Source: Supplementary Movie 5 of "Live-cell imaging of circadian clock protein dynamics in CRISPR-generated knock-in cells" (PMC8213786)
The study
The authors use CRISPR/Cas9 to insert fluorescent tags into the genes of two circadian clock proteins, PER2 and CRY1, in human cell lines, so that each tagged protein is made from its own gene, and follow them in single living cells.

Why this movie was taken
It follows both proteins in the same cell. It shows one U-2 OS (human osteosarcoma) double knock-in cell, cropped around its nucleus, after its clock was synchronized with dexamethasone (30 min, then washed out). Left: CRY1-mClover3 (green). Middle: PER2-mScarlet-I (red). Right: merge. Widefield fluorescence, one image per hour; the printed clock, in hours after synchronization, runs from 2 h to 72 h. No scale bar is visible in the frames supplied. Signals are weak; bright spots around the nucleus that appear in different colour channels also occur in untagged cells and are classed by the authors as auto-fluorescence.

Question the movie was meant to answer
How do the amounts of CRY1 and PER2 behave over three days in one cell, and how do the two compare in timing?

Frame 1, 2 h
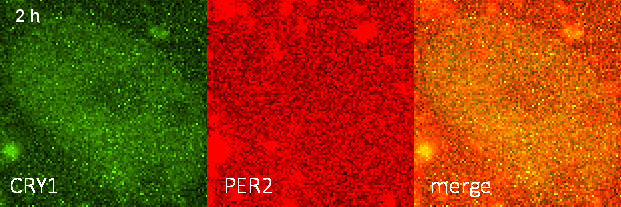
This cell carries a self-sustaining feedback clock. From other work, CLOCK:BMAL1 switches on the PER and CRY genes, and their proteins assemble with casein kinase 1, enter the nucleus and repress CLOCK:BMAL1. Repression lifts as PER2 and CRY1 are ubiquitinated (mainly through β-TrCP and FBXL3, respectively) and degraded, so a new round starts about once a day. Dexamethasone, acting through the glucocorticoid receptor, induces PER genes and resets the phase. Because each tag sits in its own gene, nuclear brightness should follow the balance of synthesis, import and degradation for each protein, and the movie can test whether CRY1 rises and falls with PER2 or lags it.

At 2 h the two repressors are already unequal. CRY1 fills a large oval nucleus slightly above the surrounding cytoplasm, with a dimmer central patch that is probably a nucleolus from which it is largely excluded. This CRY1 is probably left over from the previous cycle. PER2 shows no nuclear outline above background, so any protein made in response to dexamethasone has not yet accumulated detectably there. The bright bodies beside the nucleus, two of them present in both channels, fit autofluorescence and should not be counted as clock protein.

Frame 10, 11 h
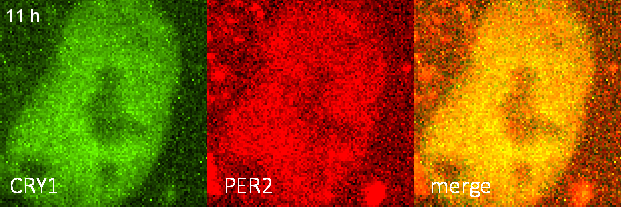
The cell is now filling its nucleus with both repressors, entering the accumulation phase of the feedback loop. CRY1 begins to rise by 4-5 h and climbs steadily, more than doubling above the cytoplasm by 10-11 h. PER2 emerges soon after: a faint nuclear excess appears at 6-7 h, the nucleus is outlined by 8 h, and the signal is strong by 10 h and no higher at 11 h, although the display is partly clipped there. For both proteins, synthesis and import must be outpacing loss. The cytoplasm stays much dimmer in CRY1, so new protein probably enters the nucleus without piling up outside. From other work, the CRY-binding part of PER2 stabilizes CRY and competes with FBXL3 for it [PMC4157330], which could help them rise together.

CRY1's earlier visibility doesn't prove it leads: it began from a detectable baseline, whereas weak PER2 must emerge from a high background. The order of their peaks will be more telling. Several sharp dark holes now interrupt CRY1, the largest also dim in PER2, strengthening the reading that nucleoli exclude both proteins.

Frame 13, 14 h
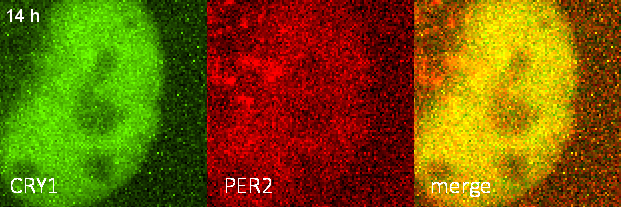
The two repressors now part ways: PER2 is already declining while CRY1 stays high. PER2 remains near its maximum to about 12 h, then falls at 13 and 14 h. Its nuclear excess at 14 h is still roughly two-thirds of the peak, because much of the visible dimming is a fall in the PER2-channel background, which drops by about a third over the same two hours. CRY1 steps up again by 12 h and holds that level at 13-14 h. Its nucleolar gaps stay well defined, so loss of focus is an unlikely cause of the PER2 drop.

PER2 loss must now exceed its supply, probably because repression is cutting new synthesis while CK1-primed, β-TrCP-dependent degradation continues. CRY1 is probably longer-lived or still being made; from other work, its transcription is delayed relative to PER2's. In mouse liver, CRY1 persists on CLOCK:BMAL1 after PER2 has left, extending repression; this cell's CRY1-rich nucleus could be entering a similar late phase. A PER2-first peak order is emerging, pending CRY1's own decline.

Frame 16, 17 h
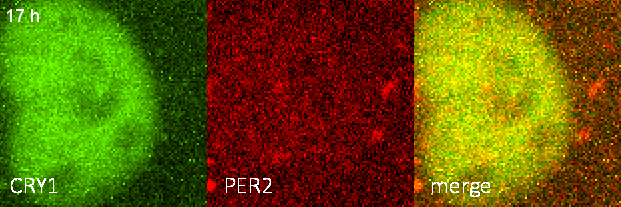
The nucleus is now dominated by CRY1 with little detectable PER2, so the repressors have separated in amount as well as timing. PER2 continues to fade through 15 and 16 h, and by 17 h its nuclear outline is barely distinguishable from background. CRY1 instead brightens once more at 15 h, then eases at 16-17 h while staying far above the cytoplasm.

The 15 h maximum needs care: the nucleus is narrower and indented then, and broadens by 17 h. In widefield, a compact, thicker nucleus packs more protein into each pixel, so CRY1 could be on a plateau with little change in total amount. Either way, it outlasts PER2 by several hours, supporting the PER2-first order.

Because PER2 normally helps shield CRY1 from FBXL3, its loss might be expected to expose CRY1 to degradation. The slow CRY1 response suggests that continued synthesis or a long CRY1 half-life is buffering it, probably prolonging repression of CLOCK:BMAL1, whose activity is not reported here.

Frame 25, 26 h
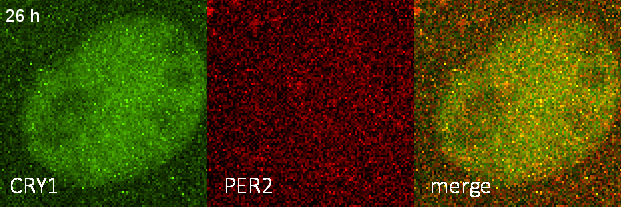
CRY1 falls sharply in this interval, and the cell probably divides. At 18 h CRY1 eases and its nucleoli soften. At 19 h the nuclear edge and nucleoli are lost in a broad, still bright CRY1 glow, and blurred autofluorescent material gathers beside it, as in a rounding cell. By 20 h a smaller, rounder nucleus has formed with poorly defined nucleoli. Over 21-22 h it enlarges, its CRY1 partly recovers and distinct CRY1-poor nucleoli return, as expected of reimport into a new nucleus. Nuclear CRY1 summed over the nucleus is about 40-45% lower at 22 h than at 17 h, close to the halving that sharing between daughters would give. Mitotic chromosomes and a sister nucleus are not visible here, and the 19 h image is also out of focus, so division is inferred.

After 22 h CRY1 dims again to 26 h, this time in an intact nucleus, which fits loss exceeding supply, probably through FBXL3. Its nucleus-to-cytoplasm contrast remains clear, so substantial repressor is left.

PER2 has no nuclear excess at 20-22 h; the bright PER2-channel patches at 19 h are autofluorescence. A faint haze then develops over the nucleus by 26 h, so a small new PER2 rise may be starting while CRY1 still falls.

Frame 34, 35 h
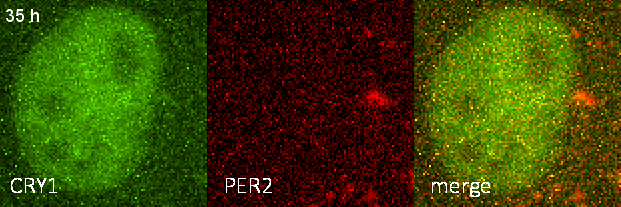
The cell has passed its CRY1 trough and is beginning to accumulate CRY1 again, though only modestly. CRY1 is nearly flat and low from about 27 to 32 h, then rises by roughly a fifth to 34-35 h, about a day after its first climb. The same nucleoli remain recognizable as the nucleus turns by about a quarter-turn, with the autofluorescent bodies shifting around it in the same direction. The rise therefore follows one intact nucleus rather than another division, although a shape change could add some brightness.

PER2 shows a weak nuclear haze at about 26-29 h, under a fifth of its first-wave excess. The haze coincides with the CRY1-marked nucleus and looks dimmer in its largest nucleolus, so it is probably a small second pulse. It is gone by 31-32 h, and none is detectable at 34-35 h. PER2 thus probably came first again, with much lower amplitude. CRY1 synthesis probably now exceeds loss as its delayed transcription takes over; its rise here does not need abundant PER2 at the same moment.

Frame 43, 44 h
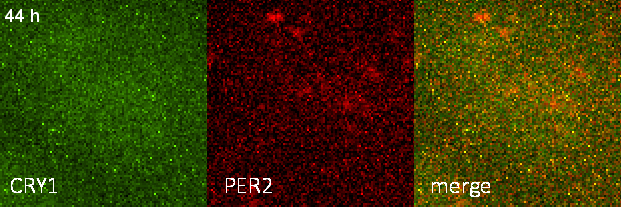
CRY1 completes a shallow second peak, then abruptly loses its nuclear confinement. Its nuclear signal is highest at about 35-36 h, a little over 20 h after the first CRY1 maximum but only about half as bright, and eases gradually through 38-42 h. PER2 stays undetectable in the nucleus through 43 h, so CRY1 peaks here without PER2 alongside it.

The change between 43 and 44 h is different. At 43 h the nucleus is still edged but smaller and notched; at 44 h its outline and nucleolar gaps have vanished, leaving faint, diffuse CRY1 across the field. Clock-driven degradation would be expected to dim a nucleus whose edge remained. The cell is probably in mitosis, with nuclear envelope breakdown mixing CRY1 into the cytoplasm. Autofluorescent bodies now lie over former nuclear territory, which fits rounding, and the timing is about 25 h after the probable division at 19 h. Defocus remains possible, since no chromosomes are labelled.

The weak central PER2-channel haze at 44 h shouldn't be read as a new pulse: a rounded, thicker cell could concentrate autofluorescence there.

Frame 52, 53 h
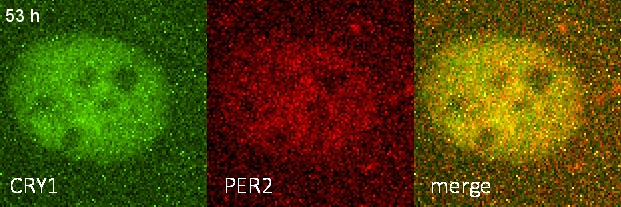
The cell has entered another joint accumulation phase, with PER2 now clearly back in the nucleus alongside CRY1. CRY1 is weak at 45-48 h, then climbs through 50 h to 53 h. PER2 is at most a trace above background at 46-47 h, a haze at 48 h, distinct by 50 h and strong at 52-53 h, when CRY1's largest nucleolar gaps are dim in PER2 too. The nucleus turns without shrinking much, so compaction is unlikely to explain both rises. Renewed CLOCK:BMAL1-driven synthesis is probably outpacing degradation, and mutual stabilization may help, as in the first wave. PER2's strong pulses are about 42 h apart, probably two cycles with the faint 26-29 h haze between, whereas CRY1 also peaked, modestly, in the middle cycle. Which peaks first this time is still open.

The aftermath of 44 h favours division over a passing loss of focus. The nucleus that reappears at 45-46 h is about a fifth smaller than at 41 h, holds only about 60% of the earlier nuclear CRY1 and has a new set of nucleoli, and it stays small to 53 h. No sister is visible in this tight crop, so the division is still inferred. This wave therefore probably builds up in a daughter nucleus.

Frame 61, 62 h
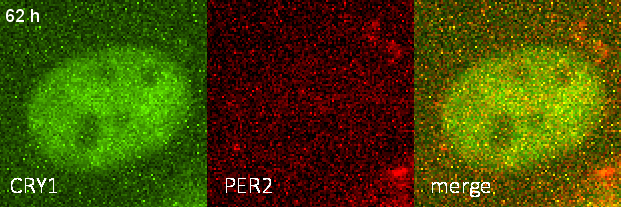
The cell repeats the sequence of its first wave: PER2 peaks and is cleared while CRY1 persists. PER2 is strongest at about 53-54 h, weaker by 56 h, faint at 58 h and indistinguishable from background by 62 h. CRY1 instead climbs to a maximum at about 59-60 h and has eased only modestly by 62 h. Autofluorescent bodies remain bright in the PER2 channel and CRY1's nucleoli stay recognizable as the nucleus turns, so neither lost focus nor division readily explains the PER2 fall.

The order left open at 53 h is therefore PER2 first, by roughly 5 h. That lag is approximate, because the nucleus narrows at 59-60 h and may concentrate CRY1, although CRY1 is already high in the broader nucleus at 58 h. Repression and degradation are probably removing PER2 while delayed synthesis or slower turnover sustains CRY1, which could prolong repression of CLOCK:BMAL1. CRY1's three maxima, near 15, 35-36 and 59-60 h, fit a roughly daily rhythm.

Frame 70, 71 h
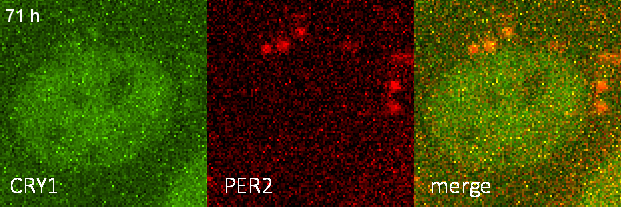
The cell is now clearing CRY1, closing its third wave long after PER2 has gone. CRY1 stays high through 64 h, eases at 65-66 h, and falls more clearly from 68 h to a weak nuclear signal at 70-71 h, still above the cytoplasm. PER2 remains undetectable in the nucleus, and the brighter bodies beside it at 70-71 h fit autofluorescence, not new PER2.

This is a cleaner falling phase than the one at 18-26 h: the nucleus stays intact, and its largest nucleolus can be followed as it turns, so division is unlikely to explain the loss. Nuclear CRY1 falls by about half between 64 and 71 h with no abrupt step. CRY1 loss, probably through FBXL3, must exceed fading synthesis. A CRY1-bright edge at the border of the field, probably a neighbouring nucleus, outshines this one at 71 h, so the imaging has not simply lost CRY1 signal; bleaching alone wouldn't allow the earlier recoveries either.

Repression of CLOCK:BMAL1 is probably easing toward another round. Over three days, CRY1 makes three roughly daily waves, the middle one shallow, and outlasts PER2 in the two where PER2 is strong; PER2's middle pulse is faint.

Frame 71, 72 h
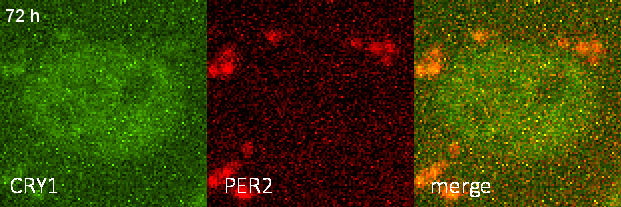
The cell ends the movie low on the falling side of its third CRY1 wave, with PER2 still absent. CRY1 is slightly dimmer than at 71 h, continuing the decline of the last few hours with little sign of levelling, but it still marks the nucleus above the cytoplasm. Its largest nucleolus keeps its place, so the nucleus is intact and some repressor remains. CRY1 loss therefore still seems to exceed synthesis, and one hour can't show whether this is the trough.

PER2's absence doesn't mean the clock has stopped: a day after the 53-54 h peak, the next maximum would be due only at about 77-78 h. Its accumulation became visible about 5 h before the last peak, so even the start of a new rise need not show yet. The bodies around the nucleus have regrouped within an hour, and some also show faintly in the CRY1 channel. They are probably autofluorescent lysosomes moving through the cytoplasm.

For this cell, CRY1 is the clearer daily rhythm, and it peaks hours after PER2 in both strong PER2 waves.

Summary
This cell runs a delayed negative-feedback clock. From other work, CLOCK:BMAL1 drives PER and CRY transcription, and their proteins enter the nucleus, repress it and are degraded, allowing a new round. Dexamethasone set the starting phase. CRY1 began low but visible at 2 h, climbed from 4-5 h and stayed high at about 12-17 h. PER2 emerged at 6-8 h, was strongest at 10-12 h, still clear at 14-15 h and nearly gone by 17-18 h. CRY1 fell abruptly around 19 h, then slowly to a flat low at 27-32 h, and made a modest second peak at 35-36 h, after a faint PER2 haze at 26-29 h. Its nuclear signal was disrupted at 44 h and weak at 45-48 h. Both then rose: PER2 peaked at 53-54 h and CRY1 at 59-60 h. By 72 h CRY1 was weak and PER2 absent. Changing balances of synthesis and degradation probably drove the waves, with two probable divisions, near 19 and 44 h, cutting nuclear CRY1.

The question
The movie answers it partly. CRY1 makes three roughly daily nuclear waves (maxima near 15, 35-36 and 59-60 h), the middle one a rise of only about a fifth above its trough, and never disappears for long. PER2 makes two clear, shorter pulses (10-12 and 53-54 h) and probably a faint one at 26-29 h. In both clear pulses PER2 peaks first and CRY1 outlasts it: CRY1 remains strong with little or no visible PER2 at 17 and 62 h. The lag is about 3-5 h in the first wave, where CRY1's plateau and display clipping blur the peaks, and about 5-6 h in the third. In mouse SCN slices, virally expressed CRY1 also peaked about 6 h after PER2 [PMC8795536]. The middle lag is too uncertain to use. Absolute amounts can't be compared between the tags, the PER2 background falls steeply over the first day, and one cell with weak PER2 cannot establish a general lag.

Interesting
CRY1 completed its middle wave with very little visible PER2 (35 h). CRY1 accumulation may not need matching PER2, perhaps because PER1 or CRY1's own delayed transcription supports it. Confidence is moderate, since PER2 may lie below detection. Brighter tags, PER1 co-imaging and PER2 depletion would test this.

CRY1 is reduced in patches that are probably nucleoli (35, 62 h), and PER2 appears dim in the largest ones when abundant. Exclusion could keep repressors near CLOCK:BMAL1 chromatin, or merely reflect dense nucleoli that lack binding partners. I am fairly confident for CRY1, less so for PER2. A nucleolar marker, confocal imaging and a free-fluorophore control would test it.

The cell probably divided near 19 and 44 h. Each time CRY1 lost its nuclear outline for one image, then a smaller nucleus returned with its nucleoli re-forming and only about 55-60% of the earlier nuclear CRY1. The study's CRY1-only cell shows a similar sequence at 27 h. Confidence is fairly high for 44 h and moderate for 19 h. Sharing repressors between daughters could lower the next wave: in fibroblasts, divisions shift circadian timing, and repressor dilution is one proposed reason [PMC4299496]. Whether division weakened this cell's second waves is a guess. A histone marker, a wider field and images every few minutes would test it.

